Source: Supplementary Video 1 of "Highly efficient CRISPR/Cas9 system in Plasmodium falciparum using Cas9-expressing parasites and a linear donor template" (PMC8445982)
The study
The authors insert a cas9 expression cassette into the kahrp locus of P. falciparum strain 3D7, making the line 3D7cas9, and use this line for gene editing. The parasites are grown in human red blood cells in vitro.

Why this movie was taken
It is part of checking the new line's development, here its sexual stages. The text cites it for a test of male gamete formation (exflagellation) in 3D7cas9, using what the paper calls xanthic acid (probably xanthurenic acid) as the inducer. It is a single panel that looks like transmitted light, with no fluorescent marker described. A scale bar at bottom right is labelled in Japanese, apparently 20 pixels; its real length is not given. Frame interval, total duration and time since induction are not stated. The paper does not identify individual cells or objects in the frames.

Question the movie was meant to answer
Do male sexual stages of the Cas9-expressing line respond to the inducer, and if so, where in the field and with what kind of movement?

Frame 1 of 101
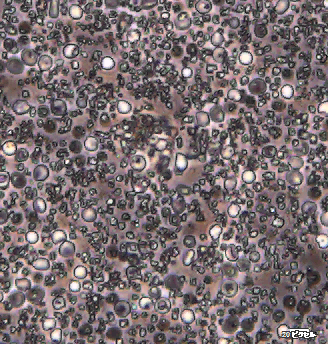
The system is a culture of human red blood cells carrying sexual-stage P. falciparum, in a line with cas9 inserted at kahrp. KAHRP builds the knobs of infected red cells and has no known role in making gametes, so the test is whether the edited line can still complete this step. In work on Plasmodium generally, a temperature drop plus xanthurenic acid raises cGMP in the mature male gametocyte, activating PKG and releasing calcium. CDPK4 and other kinases then drive three rapid genome replications while axonemes assemble in the cytoplasm. Within roughly 10 to 20 minutes the male rounds up, escapes its red cell and sheds up to eight flagellated gametes, whose beating tugs neighbouring red cells. Females also round up and emerge, but grow no flagella.

Here the cells lie crowded as rounded bodies of varied refractility among many smaller angular bodies, probably shrunken or crenated red cells and fragments. No crescent gametocyte or free flagellum can be made out. A dark spot inside one round cell beside the central gap could be haemozoin, but uninfected cells and optics can look similar. A still frame cannot show beating, so whether any male has activated remains open; local, repeated jostling of cells around one point would be the telling sign.

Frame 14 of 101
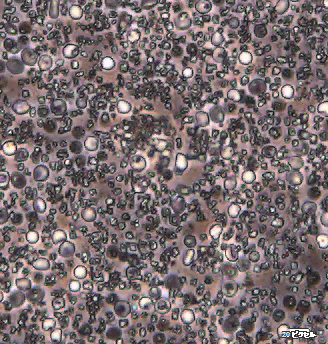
A male is probably already beating at one point: the small patch between the loose clump and the central gap. There a rounded translucent body at the clump's edge, a small oblong cell beside the gap and a dim grey round cell between them shift from every frame to the next, several times further than cells elsewhere. The grey cell lies against a bright refractile body, which moves much less. The bulk of the clump is as quiet as the rest of the field, so the motion belongs to this patch rather than to loose piles in general.

The cells move back and forth and stay within the patch, as expected if gametes still tethered to an activated male drag on adhering red cells. In other work an exflagellation centre is defined by just this, vigorous beating within a cluster of red cells (PMC8561384). The large round cells hold their positions and the whole field does not drift, which argues against flow. The spot-bearing round cell close by jitters slightly more than distant cells while its dark spot broadens to one side, so it may be lightly nudged. No flagellum is resolved, so the beating is inferred from the cells it moves.

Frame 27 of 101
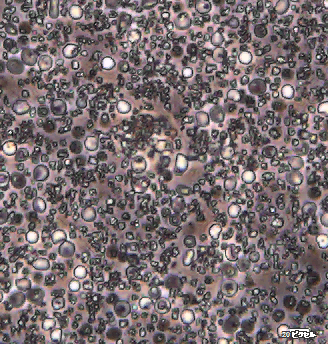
The patch between the clump and the gap keeps shaking, which strengthens the reading of a tethered, beating male. The small oblong cell changes repeatedly between an open outline and a two-lobed one, as if rocked, while the rounded translucent body at the clump's edge is jerked about; both end close to where they began. Cell movement here remains more than twice that of the field as a whole, and it reverses within a frame or two instead of accumulating.

Thermal wobble should affect loose small cells everywhere, yet no other group in the field moves like this. The spot-bearing neighbour is caught up intermittently: it turns from round to squarer in a few jolts, and its dark patch comes to lie at the margin facing the clump, beside a bright band. That cell is probably being rocked or tilted, so its changing pattern need not mean that haemozoin moves inside it.

The large round cells and the elongated bright cell at the gap keep their places, so the force is local and gives no net transport. No flagellum or freely swimming gamete is resolved.

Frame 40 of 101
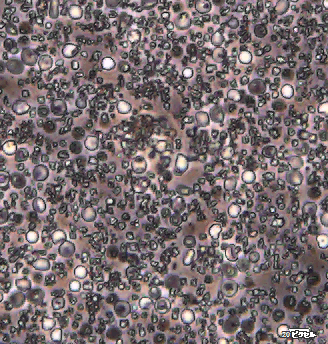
The same few cells go on being shaken in the same place, a little more gently than before, so the likely exflagellation centre is persistent and anchored. The oblong cell beside the gap keeps a two-lobed or boxy outline but shifts slightly in most frames, and the translucent body with its small dark cell jostles at the clump's edge. The bright refractile body next to them changes mainly along the edge that faces these moving cells, so its altered outline is probably partly theirs.

In other work, dynein-driven axonemes shake red cells that stick to the emerging gametes, and the cluster stays together while they are tethered. That fits a patch which rearranges without spreading, although the movie does not show it assembling. The spot-bearing neighbour gets one strong jolt early in this interval and then settles with its dark patch still at the clump-facing margin, so it may still be pulled at times.

The surrounding large cells stay in place. No flagellum or released gamete is resolved, so male activation is probable on the evidence of the movement alone.

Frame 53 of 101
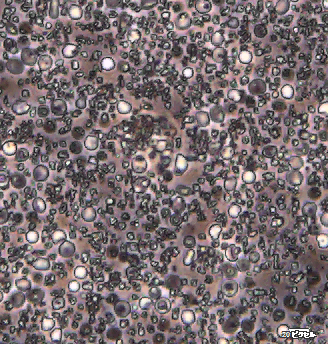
The shaking at the patch becomes stronger, including the clearest single tug so far. In frames 48 and 49 the small dark cell and the translucent body at the clump's edge swing out together, then return by frame 50, while the neighbouring oblong cell turns from two-lobed to a long open outline. Cells that move together and spring back are more likely to be pulled by something attached to them than to be drifting or diffusing.

A beating male tethered among these cells would probably do this, because its gametes bend in changing directions while their bases stay fixed. The movement recruits no further red cells and the clump neither spreads nor disperses, so the centre stays small. The spot-bearing neighbour keeps its dark patch and its place, with only minor jitter.

The bright cell at the gap is a little more pointed at one end, a slow change without the frame-to-frame jerking of the patch beside it. Loose cells well beyond the clump turn slightly, but much less. No flagellum or released gamete is resolved.

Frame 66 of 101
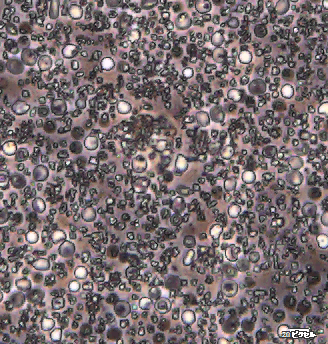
The likely exflagellation centre is still working, though more gently. The small oblong cell beside the gap goes on rocking and ends with a two-lobed outline, while the translucent body at the clump's edge moves less than it did. Even so, cells in this patch still change about twice as much from frame to frame as the rest of the field, so the drop is in strength and does not mean the male has stopped. In other work, male gametes live only about 30 to 40 minutes (PMC4150949), but one gentle stretch in a movie of unknown duration cannot show that they are tiring.

Across the gap, a dense knot of small cells keeps its place and moves no more than the field in general. A bright cell beside it shows a small dark spot more clearly, probably because it tilted. The knot is therefore a useful comparison: densely piled small cells do not shake by themselves here, which weakens thermal wobble as an explanation for the active patch.

The spot-bearing neighbour and the bright cell at the gap stay in place, and no flagellum or released gamete is resolved.

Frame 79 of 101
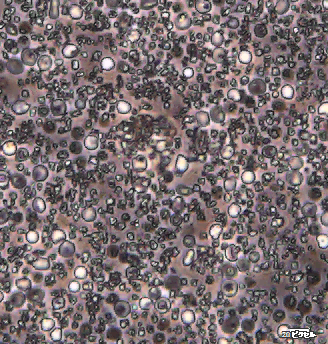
The tethered male probably keeps beating, because the oblong cell beside the gap and the translucent body at the clump's edge go on shifting back and forth while the rest of the culture rests. The oblong cell alternates between two-lobed and ring-like outlines without leaving its spot. The patch stays the same size, drawing in no more red cells and releasing none.

The spot-bearing cell becomes squarer and its dark patch shrinks to a compact spot at the margin facing the clump. It stays in place but jumps now and then, more than distant cells do, so it is probably nudged by the same source. An alternative is that it is simply loosely held and tilting.

The knot across the gap is no more active than the field, and the bright cell beside it still shows its small dark spot. So the movie continues to offer one site of response. No flagellum or free gamete is resolved; slender gametes among crowded, refractile red cells would be hard to see at this resolution even while they pull on their neighbours.

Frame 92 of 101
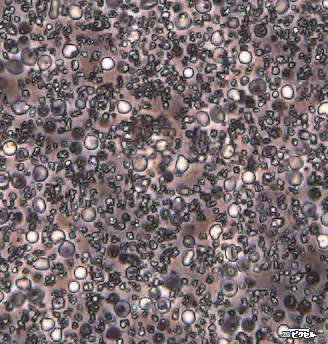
The spot-bearing cell next to the active patch changes abruptly: between frames 84 and 86 its dark spot and bright band vanish and it becomes a rounder, evenly grey cell, with one smaller jolt near frame 90. It stays in place. A loosely held cell tipped to a new orientation or focal height, perhaps by a tug from the neighbouring centre, would probably do this. Sudden loss of contents through a leaking membrane could also flatten the contrast, but nothing here reports that. Haemozoin is a persistent crystal, so pigment is a weaker explanation for the spot, although crystals moving out of focus could also disappear.

Rounding of an activating gametocyte is possible, but no flagella emerge from this cell. The repeated shaking stays centred a short distance away, where the oblong cell and the translucent body keep moving back and forth and the dim grey cell between them shifts more than before.

The knot across the gap stays as quiet as the field. The evidence therefore still points to one tethered, beating male, with no gamete resolved.

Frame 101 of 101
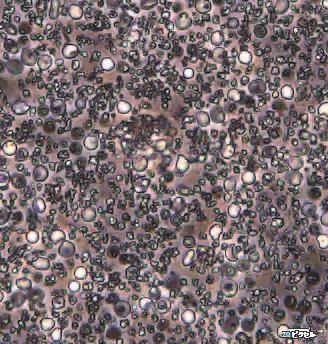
The likely exflagellation centre is still active when the recording stops. The translucent body at the clump's edge is jostled as strongly as at any time, the oblong cell beside the gap keeps rocking, and the edge of the bright refractile body next to them changes with the moving cells. Cells in this patch move several times further per frame than cells elsewhere, yet end the movie where they started, so the gametes, if this reading is right, have not broken free and carried anything away.

The spot-bearing neighbour, now rounded and grey, has gone still. It may have lost its attachment to the moving cells or settled flat. The large cells around the gap keep their places, and the knot across the gap remains as quiet as the field.

One male of the Cas9-expressing line therefore probably responded, and this is read from the movement it imposes because no flagellum or freed gamete is resolved. A single active site says nothing about how often males respond, and without the parental line alongside, the movie cannot show whether the kahrp insertion changes that rate.

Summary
In Plasmodium generally, a cooled mature male gametocyte exposed to xanthurenic acid raises cGMP and calcium, replicates its genome three times and builds axonemes. It then sheds up to eight motile gametes, whose beating shakes adhering red cells. KAHRP, a knob protein, has no known role in this.

Here nearly all the crowded cells keep their places from frame 1 to 101 and only jiggle. One small patch, between the loose clump and the central gap, shakes throughout. A rounded translucent body, a small oblong cell and a dim grey cell there move back and forth, typically about four to six times further per frame than cells elsewhere, and return. The shaking strengthens in frames 40–53, with a clear swing out and back at 48–50, eases at 53–66 and is strong again at 92–101, but never stops. The spot-bearing neighbour is jolted at times, becomes squarer in frames 14–27 and more so by 79, turns grey at 84–86 and is still after 92. A knot across the gap is no more active than the field. No flagellum, freed gamete or growing red-cell cluster is resolved. Real times are unknown because the frame interval is not given.

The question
Probably yes: one male of the Cas9-expressing line appears to be exflagellating, in the patch between the clump and the central gap, with repeated local tugging and no net transport. In other work exflagellation centres are recognised in this way, as beating within a cluster of red cells (PMC8561384), and are counted from the movement in short videos (PMC5958111). Three things argue against thermal wobble: the motion is confined to one patch, it lasts the whole movie, and equally loose piles of small cells elsewhere, including the knot, stay quiet. The evidence is still indirect, since no flagellum is seen. Only one site responds in this field, so the movie gives no rate. Without an uninduced culture or parental 3D7 for comparison, it shows that the line can probably complete this step, but not that the insertion leaves its efficiency unchanged or that the inducer was needed.

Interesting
First, the spot-bearing cell beside the active patch lost its dark spot and bright band within about two frames (84–86), then stopped jittering. Being tipped over by the neighbouring tugging is most likely. Sudden leakage of its contents or an activating gametocyte are possible, with low confidence. Polarised light for haemozoin, a DNA dye and a gametocyte marker, with focal stacks, would separate these.

Second, the shaking involves only a few small cells, while large cells right beside it, such as the bright cell at the gap, move no more than the field. I am fairly sure of the contrast, but not of its cause: gametes may hold only certain cells, or the large cells may be fixed to the surface. The bright cell's slowly sharpening end, visible from about frame 27 to 101, is therefore more likely a gradual turn than a pull. Fast, higher-magnification imaging with a tubulin dye, plus an axoneme-motility inhibitor, would show which cells the gametes touch and whether the shaking stops.

Third, large round cells and many small angular bodies coexist throughout. I am fairly sure of the two size classes, but not of their cause: crenation, osmotic stress, old blood or fragments could contribute. Stressed red cells might alter adhesion to gametes. Comparing fresh with stored blood at measured osmolarity and pH, with and without inducer, while scoring exflagellation, would test this.

